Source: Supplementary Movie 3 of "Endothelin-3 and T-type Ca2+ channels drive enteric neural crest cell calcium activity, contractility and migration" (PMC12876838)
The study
The authors image calcium in enteric neural crest cells, which migrate along the embryonic gut to form its nervous system, and test with ligands and drugs what controls calcium activity and whether it relates to migration.

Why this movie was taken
It tests the ligand endothelin-3 (EDN3). Guts from Ht-PA::Cre; GCaMP6f mouse embryos were dissected, immobilised in agarose and filmed live on a spinning-disk confocal (x10, normally 1 frame per second). The grey signal is GCaMP6f, expressed in neural crest cells and brighter when intracellular calcium rises. Title cards separate the parts. The first is an E11.5 gut at the ileo-cecal junction (card: ileum at top, cecum at bottom) with EDN3 at 1 and 10 nM; the other, according to the file description, is E12.5 ileum with 10 nM EDN3. The last frame, presumably E12.5 ileum, has a clock reading 05:29 min:sec and a 100 µm scale bar. The clock may restart between parts, and playback contains many repeated frames.

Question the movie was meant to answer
Does calcium activity in these cells differ before and after EDN3, and if so how, when and where, at each dose and stage?

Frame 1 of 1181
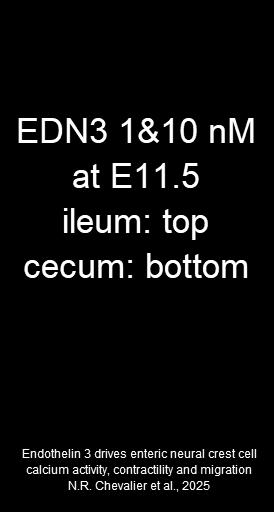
Enteric neural crest cells colonise the embryonic gut from its oral end toward the anus, advancing through the mesenchyme as connected chains while they proliferate and begin to form neurons and glia. In mice, the migration front is known to be near the ileum and cecum around E11.5, so this junction should hold both established cells and recent arrivals. The surrounding mesenchyme, especially in the cecum, makes endothelin-3, and the crest cells carry its receptor, EDNRB. Losing either leaves the distal gut without neurons, as in some forms of Hirschsprung disease.

EDNRB is a G-protein-coupled receptor. In other cells it can act through Gq and phospholipase C, making IP3 that releases calcium from the endoplasmic reticulum; calcium entry could add to this. Added EDN3 might therefore trigger calcium rises in crest cells, which GCaMP6f would report as brightening. Because the tissue already makes its own ligand, some activity may precede the addition, and 1 versus 10 nM tests how much extra is needed.

This opening frame is only a title card for the E11.5 experiment, so it shows no cells and gives no baseline. The paper title printed on it states the authors' conclusion, which the recordings still have to support.

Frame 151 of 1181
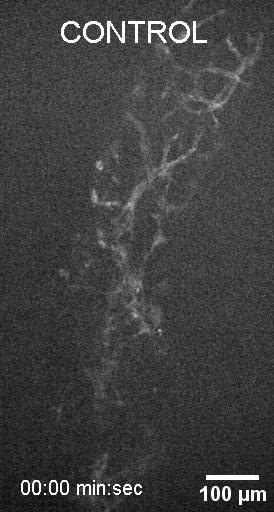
Before any EDN3 is added, the crest cells already form a branching network of chains in the ileum that continues, fainter and more broken, toward the cecum. Such chains, held together by cell–cell adhesion, are known to be how these cells advance, and a few rounded or short elongated cells lie apart from them, perhaps loosely attached or linked through processes out of the focal plane. The thinner signal on the cecal side fits a recently colonised region with fewer cells, though deeper tissue would also look dimmer.

GCaMP6f glows weakly even at resting calcium, which is probably why whole chains are faintly visible. Some cells are brighter than their neighbours, but this could mean a calcium rise in progress, more reporter, or several cells overlapping. This is the control recording's first time point, 00:00, so it gives the resting layout; whether cells fire spontaneously, perhaps driven by the gut's own EDN3, needs later control frames.

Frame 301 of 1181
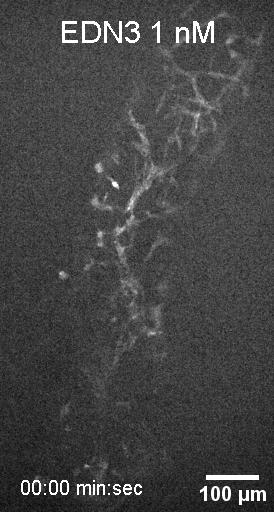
Without added EDN3, the crest cells already fire calcium transients at a low rate, roughly 8 per minute across the network over five minutes, while the chains hold their shape. Several cells fire repeatedly: the upper rounded cell beside the main ileal chain peaks at about 01:40, 03:00, 04:10 and 04:40, and a cell on the chain's other side at 01:48, 03:17 and 04:42, roughly every 90 s. These rises fade in place, so they are calcium changes and not differences in reporter or cell overlap.

At most times few or no cells are active, although up to five overlap near 03:00 and 04:10. Neighbours sometimes coincide, but no wave runs along the chain. The gut's own EDN3, acting through EDNRB, probably drives part of this activity, but other signals could too.

The clock restarts with 1 nM EDN3, and a spindle-shaped cell with a thin process is strongly bright. The same cell had fired near 03:56 in the control, so this flash is not yet a response. The chains have rearranged and a long oral-side branch is missing, so cells probably migrated during an unfilmed gap, or the focal plane shifted.

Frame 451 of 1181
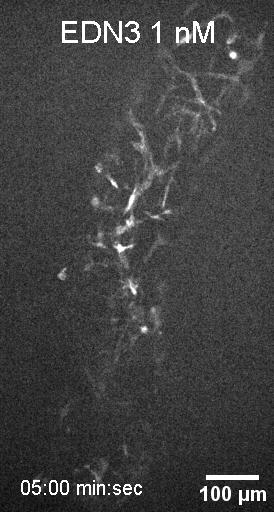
With 1 nM EDN3 present, calcium activity rises about fivefold: the crest network fires roughly 46 transients per minute against about 9 in the control, judged by the same criterion. Most of the gain comes from more cells taking part. Individual cells still refire about every 80 s, close to the spacing of repeat firing in the control. The upper rounded cell beside the main chain flares around 00:30–00:50, 01:37–02:00 and 03:05–03:40 and rests between, while the nearby spindle cell peaks at 00:00, 01:00–01:20, 02:10, 03:10 and 05:00. Each cell therefore probably runs its own cycle of store release and reuptake, with EDNRB–Gq–IP3 signalling bringing silent cells above threshold.

At 05:00 several scattered cells are bright together: part of the main chain, star-shaped cells further along it, a rounded cell nearer the cecum and one at the oral end. Dim cells between them argue against a uniform surge, and such overlap is expected by chance when so many cells fire independently. Activity is already high in the first minute, so ligand does not seem to be still building up. Fewer cells flash on the cecal side, where fewer are visible, but they too fire more than in the control. The chains largely keep their layout, so these flashes are not explained by migration.

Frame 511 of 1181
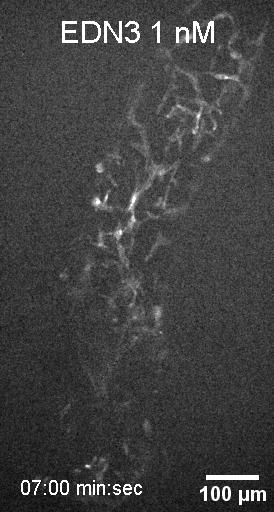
With 1 nM EDN3, crest cells keep firing repeated calcium transients that typically last 12–20 s, and the burst at 05:00 does not build: most of its bright cells have dimmed by 05:20.

Individual cells recover and fire again. The tip of the oral branch is bright at 05:20 and 06:20 and dim between, and a rounded cell toward the cecum peaks at about 04:56 and 06:12; a different cell close to it is bright at 06:40. Such resets fit store release followed by calcium clearance, with EDNRB perhaps sustaining IP3. The spindle cell, an isolated outlying cell and a star-shaped cell brighten together at 05:00 and again, at similar strength, around 06:15–06:25. Cells with similar periods will sometimes line up in this way, and across the network activity is no more synchronised than independent firing would give, so chance is enough. Only close neighbours, within about 50 µm, tend weakly to fire together. No wave crosses the network.

At 07:00 several oral branches and a small cell near the cecum are bright, so distal cells can fire too. The chains hold their layout throughout.

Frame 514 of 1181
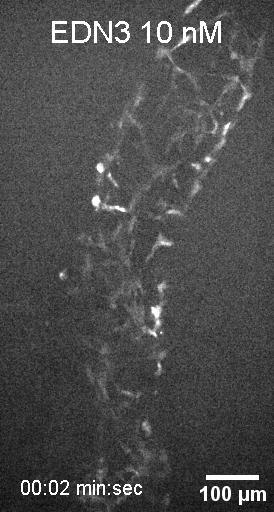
At the start of the 10 nM recording, many crest cells hold high calcium at once, more than at 07:00 in 1 nM. The two rounded cells beside the main ileal chain, an elongated cell or process next to the lower one, the isolated outlying cell, the spindle cell and a cluster toward the cecum are all strongly bright, as are several cells along a lateral chain. This would fit stronger EDNRB–Gq–IP3 signalling at the higher dose, but it is one moment at 00:02, so it could be a shared flash like that at 05:00 in 1 nM.

The response is not uniform: the central chain, partly bright at 07:00, is now dim, while most bright cells lie toward the network's edges. Perhaps ligand reaches outer cells first, or central cells are between transients.

The rounded cells keep their places, but some oral branches differ and more cecal cells are visible, so migration or a focal shift during the unfilmed gap limits comparison of cell numbers.

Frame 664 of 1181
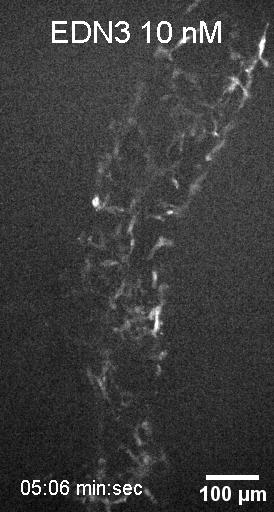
With 10 nM EDN3, the joint rise in the crest cells grows further before it wanes. The number of cells bright together climbs from 00:02 to a peak at about 00:20–00:40, stays high to about 01:00, and then roughly halves by 01:20. Afterwards the cells fire in separate transients lasting about 12–24 s, many of them every 80–100 s. The upper rounded cell and the isolated outlying cell decay steadily over the first minute and are not strongly bright again, while the lower rounded cell stays bright throughout, through sustained calcium, frequent firing or high reporter level.

At 00:54 several adjoining cells or processes in the lateral oral network light up together, so neighbours can be co-active. They may share a trigger or pass calcium through contacts. By 02:34 only one part of this branch is bright, so its cells can also fire apart.

Activity settles by 03:22–05:06 to roughly the level seen in 1 nM, still several times the control rate. The higher dose therefore adds mainly an early surge. Receptor desensitisation or partial store depletion could explain the decline, and bleaching probably contributes a little. Cecal-side cells remain dimmer but fire more often than in 1 nM or the control, although more of them are in view here. The chains stay largely in place.

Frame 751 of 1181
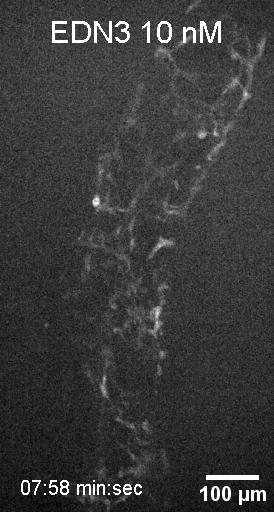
With 10 nM EDN3 still present, the crest cells keep firing calcium transients several minutes in, and the opening surge does not return. Fewer cells are bright at once than in the first minute, yet the network still fires roughly as often as in 1 nM and several times more often than before EDN3. In the cluster toward the cecum, two neighbouring cells or cell groups are bright at 05:34 and much dimmer by 06:02; only the outer one is strongly bright again at 06:58. An isolated triangular cell with a tapering process also brightens around 05:34–05:50, one of several transients it fires during the recording, and a small rounded oral cell flares at 06:30, fades, then partly recovers by 07:58. These recoveries show that cells can still refill or re-release calcium, so desensitisation or depletion is at most partial, and bleaching alone cannot explain the pattern.

The lower rounded cell never goes dark but fluctuates, and is weaker by 07:30, so high reporter level alone does not explain its signal; calcium is probably varying above a bright baseline.

An elongated cell nearer the cecum brightens at 07:58, while the chains stay in place.

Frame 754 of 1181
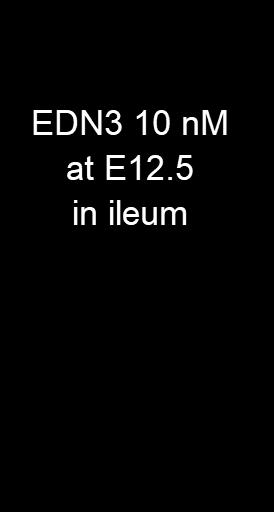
The E11.5 recording ends here, and this card, which shows no cells, moves the same 10 nM dose to ileum a day older, so no calcium response can be read yet.

In mice, the migration front is known to have entered the colon by about E12.5, leaving the ileal crest cells behind it in a denser network. More of them are becoming neurons, while others remain progenitors that still divide and rearrange. Stage could therefore alter the response through EDNRB level, G-protein coupling, calcium stores or local EDN3 supply, which is highest around the cecum at earlier stages. Progenitors probably keep more EDNRB than new neurons, so a patchy response would be plausible.

A difference from E11.5 could reflect age, but also region or gut-to-gut variation. The card does not say whether a period before EDN3 is included; without one, spontaneous firing could be mistaken for a response.

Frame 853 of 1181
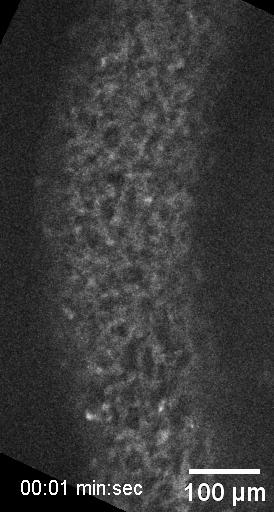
At E12.5, the ileal crest cells form a dense mesh across the visible gut face, with closely packed strands around small gaps presumably filled by mesenchyme. The separate chains and outlying cells of the E11.5 recording are gone, as expected once the migration front has passed and cells behind it proliferate and fill in. This is a different gut and region, and another E11.5 gut from the same study already has an ileal mesh, so age is not the only possible cause.

Most cells share a similar weak glow, probably near-resting calcium. Only a few small spots stand out: one in mid-network, some along one edge and a few near the end by the scale bar. They could be transients, or cells with more reporter or overlap. Nothing resembles the many strongly bright cells at the start of 10 nM at E11.5.

The clock reads 00:01, so this is the very start of the clip, but the frame carries no treatment label. It may be a brief pre-EDN3 baseline or cells just exposed, so weak activity here cannot yet be called a weak response.

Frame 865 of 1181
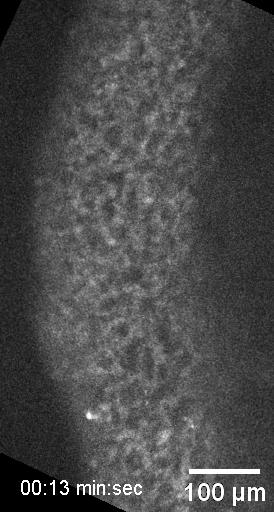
The crest cells in the focal plane have not yet visibly responded; what changes is a diffuse glow over the ileum that may be the first sign of a collective rise. It appears between 00:05 and 00:09 over the whole visible gut face at once and reaches about a third above the starting level by 00:13 near one flank, with its strongest patch on the lower part of that flank. The mesh keeps its layout and its cell-to-gap contrast, so the extra light adds evenly to cells and gaps and must come from outside the focal plane.

Because only crest-derived cells should carry GCaMP6f, such blurred light could come from cells that curve away on the flanks and are already raising calcium, as would happen if EDN3 reached the outer surface first and triggered EDNRB–Gq store release there. A change in optics when fluid is added would also brighten the whole field, and faint extra light outside the gut suggests that this contributes. The frames do not show when ligand arrived.

A small spot on the flank and one near the scale-bar end fade within seconds, as brief transients would. The brightest edge cell persists, so its signal could be sustained calcium or high reporter.

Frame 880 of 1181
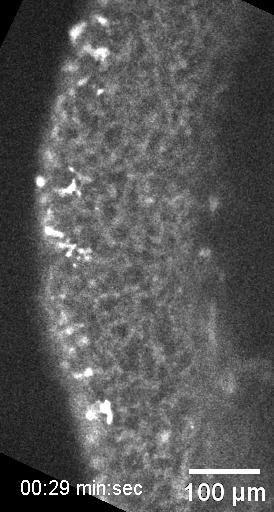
Ileal crest cells along one flank now produce strong calcium rises that recruit cells inward, while the central mesh stays near rest. At 00:17, a rounded edge cell and an elongated cell farther up the flank brighten. A strand between the flank's middle and lower parts follows by 00:21, a branched cell or cell group beside the rounded cell by 00:23, and more cells toward both ends by 00:29. The strand lights progressively over roughly 60 µm in about 8 s, and most responders stay bright.

This edge-first, lasting recruitment fits EDN3 diffusing in from the exposed surface and driving EDNRB–Gq store release, perhaps with calcium entry, although cell-to-cell relay could contribute. Fainter spots on the opposite flank by 00:25–00:29 favour outside supply. Unresponsive cells between bright ones suggest unequal receptor level or access.

These are the first sharp, cell-shaped rises, so they are firmer evidence of a response than the diffuse glow before them. They begin at several separate points along the flank, not only beside the glow's strongest patch.

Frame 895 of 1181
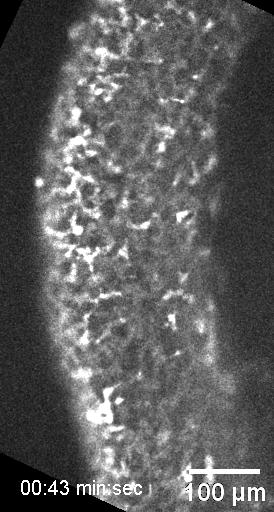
The calcium response now spreads from a marginal strip to much of the ileal crest network, and recruitment accelerates. From 00:29 to 00:35 mostly cells near the first flank join, including a strand that lights at 00:33. By 00:37 a few cells deep in the mesh and toward the opposite flank are bright, and between 00:37 and 00:43 many more fire on both sides, nearly doubling the recruited area in about 8 s. By 00:43 the first flank forms an almost continuous lit lattice, while responders in the centre and opposite half remain scattered.

Isolated distant cells firing beyond quiet neighbours argue against one contact-to-contact wave. EDN3 reaching cells from both sides and crossing each cell's EDNRB–IP3 threshold would fit better, with relay perhaps helping fill in the first flank.

The lower flank group stays bright. Some early responders near the upper end look weaker after 00:35–00:37, but light from the whole gut drops in the same two seconds and the mesh looks different, so the focal plane probably moved; this step is not good evidence that those cells had begun to clear calcium, and it may make the inner cells seem to appear more abruptly than they did.

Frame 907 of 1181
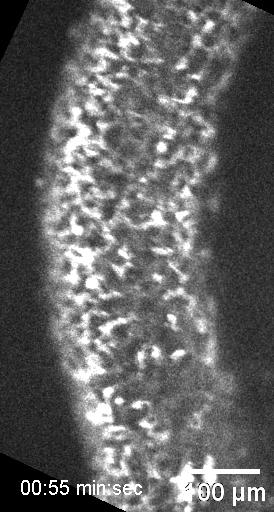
Calcium recruitment now fills in much of the ileal network: the crest cells of the first flank merge into a nearly continuous lit mesh, and the opposite flank forms its own lattice. New responders appear in steps. A strand bordering a gap inside the first flank builds up between 00:45 and 00:49, an elongated central cell joins at 00:51, and a group of cells lower in the mesh brightens from 00:49 to 00:55. The upper centre and the lower part of the opposite half stay comparatively dim.

Most responders remain bright as others join, so this looks like overlapping, sustained rises, probably prolonged store release with calcium entry, more than a narrow wave that passes and resets. The two-sided filling still favours EDN3 arriving from outside, with local relay possibly lighting strands. An isolated rounded cell on the first flank's outer margin fades between 00:51 and 00:55, so calcium may already be falling in some cells, though it could have left focus; motion blur at 00:55 exaggerates the apparent merging.

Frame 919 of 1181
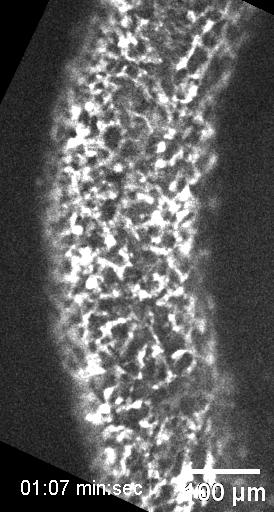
Most of the ileal crest network has now fired, as the late-responding centre and opposite half catch up with the first flank. A strand near the oral or anal end of the opposite flank is continuous by 00:57, though sharper focus exaggerates that step. A cell bordering a central gap joins by 01:01 and another nearer the first flank at 01:03, then both stay bright. Strands in the lower centre and lower opposite half, dim before, build up mainly from 01:03 to 01:07.

Typical onset falls near 00:30 at the first flank's edge, 00:40–00:50 toward the opposite edge and just after 01:00 in the centre, so the response closes in from both sides, as expected if ligand enters from the surface. Recruitment is still stepwise, cell by cell, so cells probably cross their EDNRB–IP3 threshold at different times, with relay possible along strands. Many earlier responders, including a rounded cell in the first flank, stay bright, which supports prolonged release plus calcium entry. The first flank as a whole has already passed its peak, at about 00:55, perhaps because clearance is starting there, while the centre still rises. The mesh holds its layout, so new responders, not migration, explain the filling-in.

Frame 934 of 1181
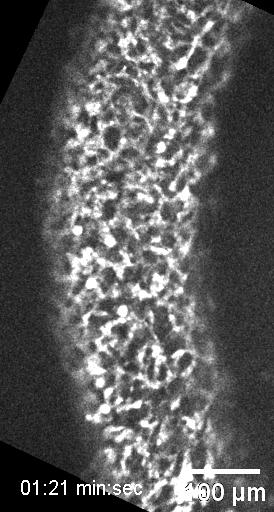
The ileal response is now turning over: crest cells that fired early are lowering their calcium while the last quiet cells join. Between 01:07 and 01:21, much of the upper and middle first flank weakens, as do parts of the opposite flank, probably because pumps clear calcium as store release wanes through partial depletion or EDNRB desensitisation. Because the lower mesh brightens meanwhile, bleaching or a uniform focus change cannot explain the whole pattern.

In that lower region, a rounded cell near the first flank comes on by 01:13–01:15, cells toward the opposite flank join over the same period, and another rounded cell goes from inconspicuous to intensely bright between 01:15 and 01:17. Strands around small central gaps fill in over several seconds. The abrupt single-cell onset suits regenerative IP3-receptor release once a threshold is crossed, and the new cells stay bright.

The sustained rises therefore last tens of seconds in many early responders, roughly 20–50 s along the first flank, though some rounded cells still hold high calcium.

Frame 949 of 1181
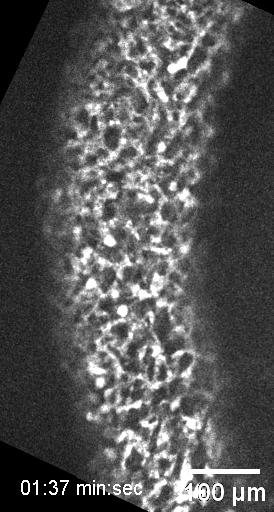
The crest cells are now in the recovery phase: calcium falls gradually across most of the ileal network, and no broad new recruitment appears. Between 01:21 and 01:37, strands along both flanks weaken, and an elongated cell in the upper part of one flank fades mainly from 01:29. The lower mesh, where cells were still joining around 01:15, also starts to dim, including strands around its small gaps. The decline therefore seems to follow the earlier recruitment, as expected if each cell's release wanes within tens of seconds while SERCA and plasma-membrane pumps clear calcium.

Recovery is uneven. The rounded cell that fired abruptly at 01:15–01:17 is still intensely bright, as is a cell body near the upper end, although its long process has dimmed. Processes may clear calcium faster because of their high surface-to-volume ratio. These persistent cells argue against bleaching or focus drift alone, and probably have prolonged release, continued calcium entry or more reporter.

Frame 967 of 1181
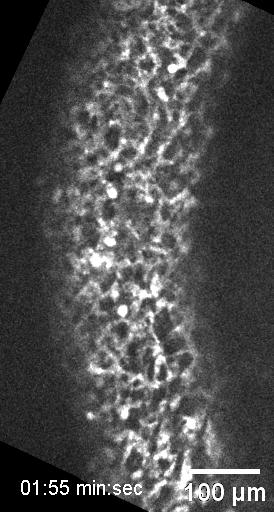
Calcium continues to fall across most ileal crest cells, but individual cells and one small group now fire against that decline, so the collective response is giving way to local activity. Strands in the lower mesh thin out from 01:37 to 01:55. A triangular cell near one flank and a rounded cell lower down, both bright until about 01:43, have largely faded by 01:49–01:53, as expected if pumps outpace release.

Meanwhile a rounded cell in the middle of the mesh brightens by 01:43 and stays bright, and another just above it joins by 01:55. A tight group beside the fading triangular cell rises mainly between 01:45 and 01:53, perhaps through a shared trigger or contact. Some cells may be late first responders and others firing again; either way, EDNRB signalling and stores are probably not exhausted everywhere.

The abruptly activated rounded cell is still intense after about 40 s, so its release or calcium entry probably persists. This qualifies my earlier view of recovery without much new recruitment.

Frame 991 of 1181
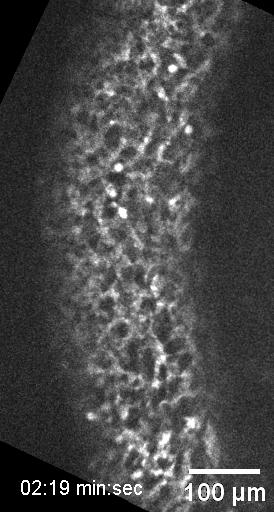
The ileal crest cells have nearly finished the collective response: strands across most of the mesh fall back toward a weak glow, while single cells still start new calcium rises. The intensely bright rounded cell in the lower middle mesh, probably the one that fired abruptly at 01:15–01:17, holds until about 02:11, dims by 02:15 and is lost by 02:19. If it is that cell, its calcium stayed high for about a minute before clearance won. A cell above it fades by 02:07, and the large bright patch between them shrinks more slowly.

New rises are local and sharp. A rounded cell near two already active ones appears by 02:15, an elongated cell on the opposite flank strengthens from 02:11, and another farther up that flank lights at 02:19. Their neighbours do not follow, so these resemble separate transients more than a second wave. With EDN3 probably still present, partial receptor desensitisation could end the shared rise while some cells keep releasable stores; ordinary spontaneous firing is equally possible.

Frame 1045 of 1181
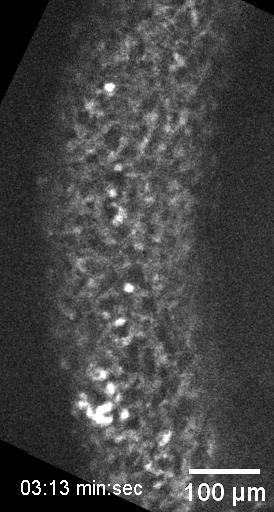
The ileal crest network has returned close to its weak glow, and calcium activity is now mostly brief, separate transients in rounded cells. One cell is bright at 02:45 and dark by 02:55. In the lower mesh, a rounded cell fires from about 02:57 to 03:09 in the same spot as the cell that held high calcium for about a minute, so it is probably that cell firing again after some 40 s of rest, with its stores refilled while EDN3 was presumably still present; a different cell just above it stays lit. An elongated cell bordering a gap instead stays bright from 02:55. The three mid-mesh cells active at 02:19 fade gradually.

Between 03:09 and 03:13, a tight group of neighbours on the lower flank, spanning about 70 µm and mostly quiet just before, lights strongly within about 4 s of one edge cell group brightening. Joint firing so localised and so fast suggests cell-to-cell relay or a shared local trigger, perhaps released ATP, more than newly arriving EDN3; purinergic receptors are known to take part in early enteric calcium activity [PMC11363105]. Most of the area this group covers had also been bright in the earlier rise, so stores there have probably refilled. A renewed spread is not yet shown.

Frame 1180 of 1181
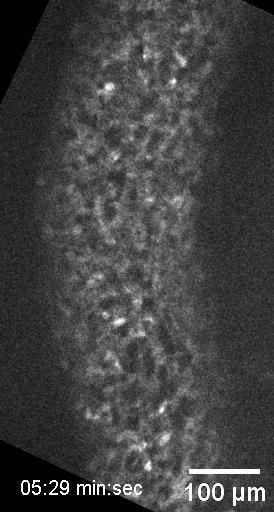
The flank group of crest cells lit at 03:13 sends a local calcium wave across the lower ileum. Cells farther up the flank peak at 03:15, strands in the lower centre light from about 03:21 and cells toward the opposite flank between 03:23 and 03:27, about 150 µm away, so the front moves at roughly 10 µm/s and weakens as it goes, while the starting group is dark again by 03:21. Its sequence of neighbours and single starting point suit cell-to-cell relay or a diffusing signal such as ATP better than a second EDN3-driven rise, and the upper mesh is not recruited. One rounded member fires alone at 04:21, so its calcium stores had refilled.

Other cells keep their own timing. Two nearby mid-mesh cells peak separately at about 04:21 and 04:50, and the elongated gap cell dims by 03:57 but is bright again at 05:29. An upper rounded cell stays bright throughout, perhaps through sustained calcium or more reporter.

At E12.5, the network thus made one shared, edge-first rise lasting about two minutes and did not repeat it at full scale, probably because EDNRB desensitised while stores recovered. At E11.5, EDN3 went with more numerous, mostly unsynchronised transients. Because the E12.5 frames mark no addition time or control, EDN3 as the trigger, and age as the cause of the difference, remain inferences.

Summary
Enteric neural crest cells carry EDNRB, a receptor that in other cells can release stored calcium through Gq and IP3. At E11.5, chains of these cells run from ileum toward cecum. Without added EDN3, over five minutes, a few cells fired, some repeatedly about every 90 s (about 9 transients per minute). In 1 nM, about three times as many sites fired, at about 46 transients per minute and mostly out of step. In 10 nM, a joint surge peaked at about 00:20–00:40 and halved by 01:20; separate transients then continued to 07:58 at about the 1 nM rate. The chains largely kept their layout within each recording.

At E12.5, the dense ileal mesh began near rest. An out-of-focus glow came at 00:07–00:13, strong rises along one flank from 00:17, and scattered cells on both sides by 00:37–00:43; the centre joined last, just after 01:00. Early responders were already fading by then, and the network was mostly dim by 02:45. Sparse firing continued to 05:29, apart from one local wave at 03:11–03:27. Ligand diffusing inward, store release and then desensitisation would explain the main rise, but the movie shows only calcium.

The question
The movie answers it largely for E11.5 and partly for E12.5. At E11.5, 1 nM (frames 301–511) raised the event rate about fivefold over control (151–300), mainly by recruiting more cells, since each refires at a similar 80–90 s interval. At 10 nM (513–751) the first minute was about twice as active as 1 nM, then fell to a similar level, so the higher dose adds an early surge more than a lasting gain. Cecal-side cells were fewer and dimmer, but also fired more. At E12.5, frames 870–934 show a clear, network-wide rise, which recovers by frame 1045. The brief quiet opening resembles a baseline, but no addition time or vehicle control is marked. This is one gut per stage, unfilmed gaps and focus shifts separate the E11.5 recordings, and region changes along with age.

Companion movies help with cause. The EDNRB blocker BQ788 cut spontaneous events to less than half, so the gut's own signal through EDNRB probably drives much of the control activity. After EDTA removed extracellular calcium, 10 nM EDN3 still made cells flash, so store release contributes.

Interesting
1. At E12.5, onset ran from both flanks to the centre, and distant cells fired beyond quiet neighbours. Direct ligand arrival probably outweighs contact relay; the pattern is clear, the cause moderately likely. In a companion movie, added ATP with EDNRB blocked also swept in from one flank, so this shape reflects how an added ligand arrives and is not special to EDN3. Fluorescent tracer, reversed perfusion, and gap-junction or purinergic blockers could separate these.

2. After the shared rise, a flank group of about 70 µm lit at 03:13 and set off a local wave that crossed about 150 µm of the lower mesh at roughly 10 µm/s. A cell in the same spot as one that had held high calcium for a minute also fired again about 40 s later. Stores therefore recover while the shared response does not repeat, perhaps because EDNRB is desensitised. I am sure of the wave and fairly sure of the refiring; the relay signal is a guess. EDN3 washout and repeat pulses, an EDNRB blocker and apyrase would test it.

3. Some rounded cells held calcium far longer than neighbours; one at E12.5 stayed bright for about a minute, while another cell's process dimmed before its body. Rounded cells may be dividing, newly neuronal or handling calcium differently. The persistence is fairly clear, the identity a guess. Staining the same cells for SOX10, HuC/D and phospho-histone H3, with a ratiometric sensor, would help.

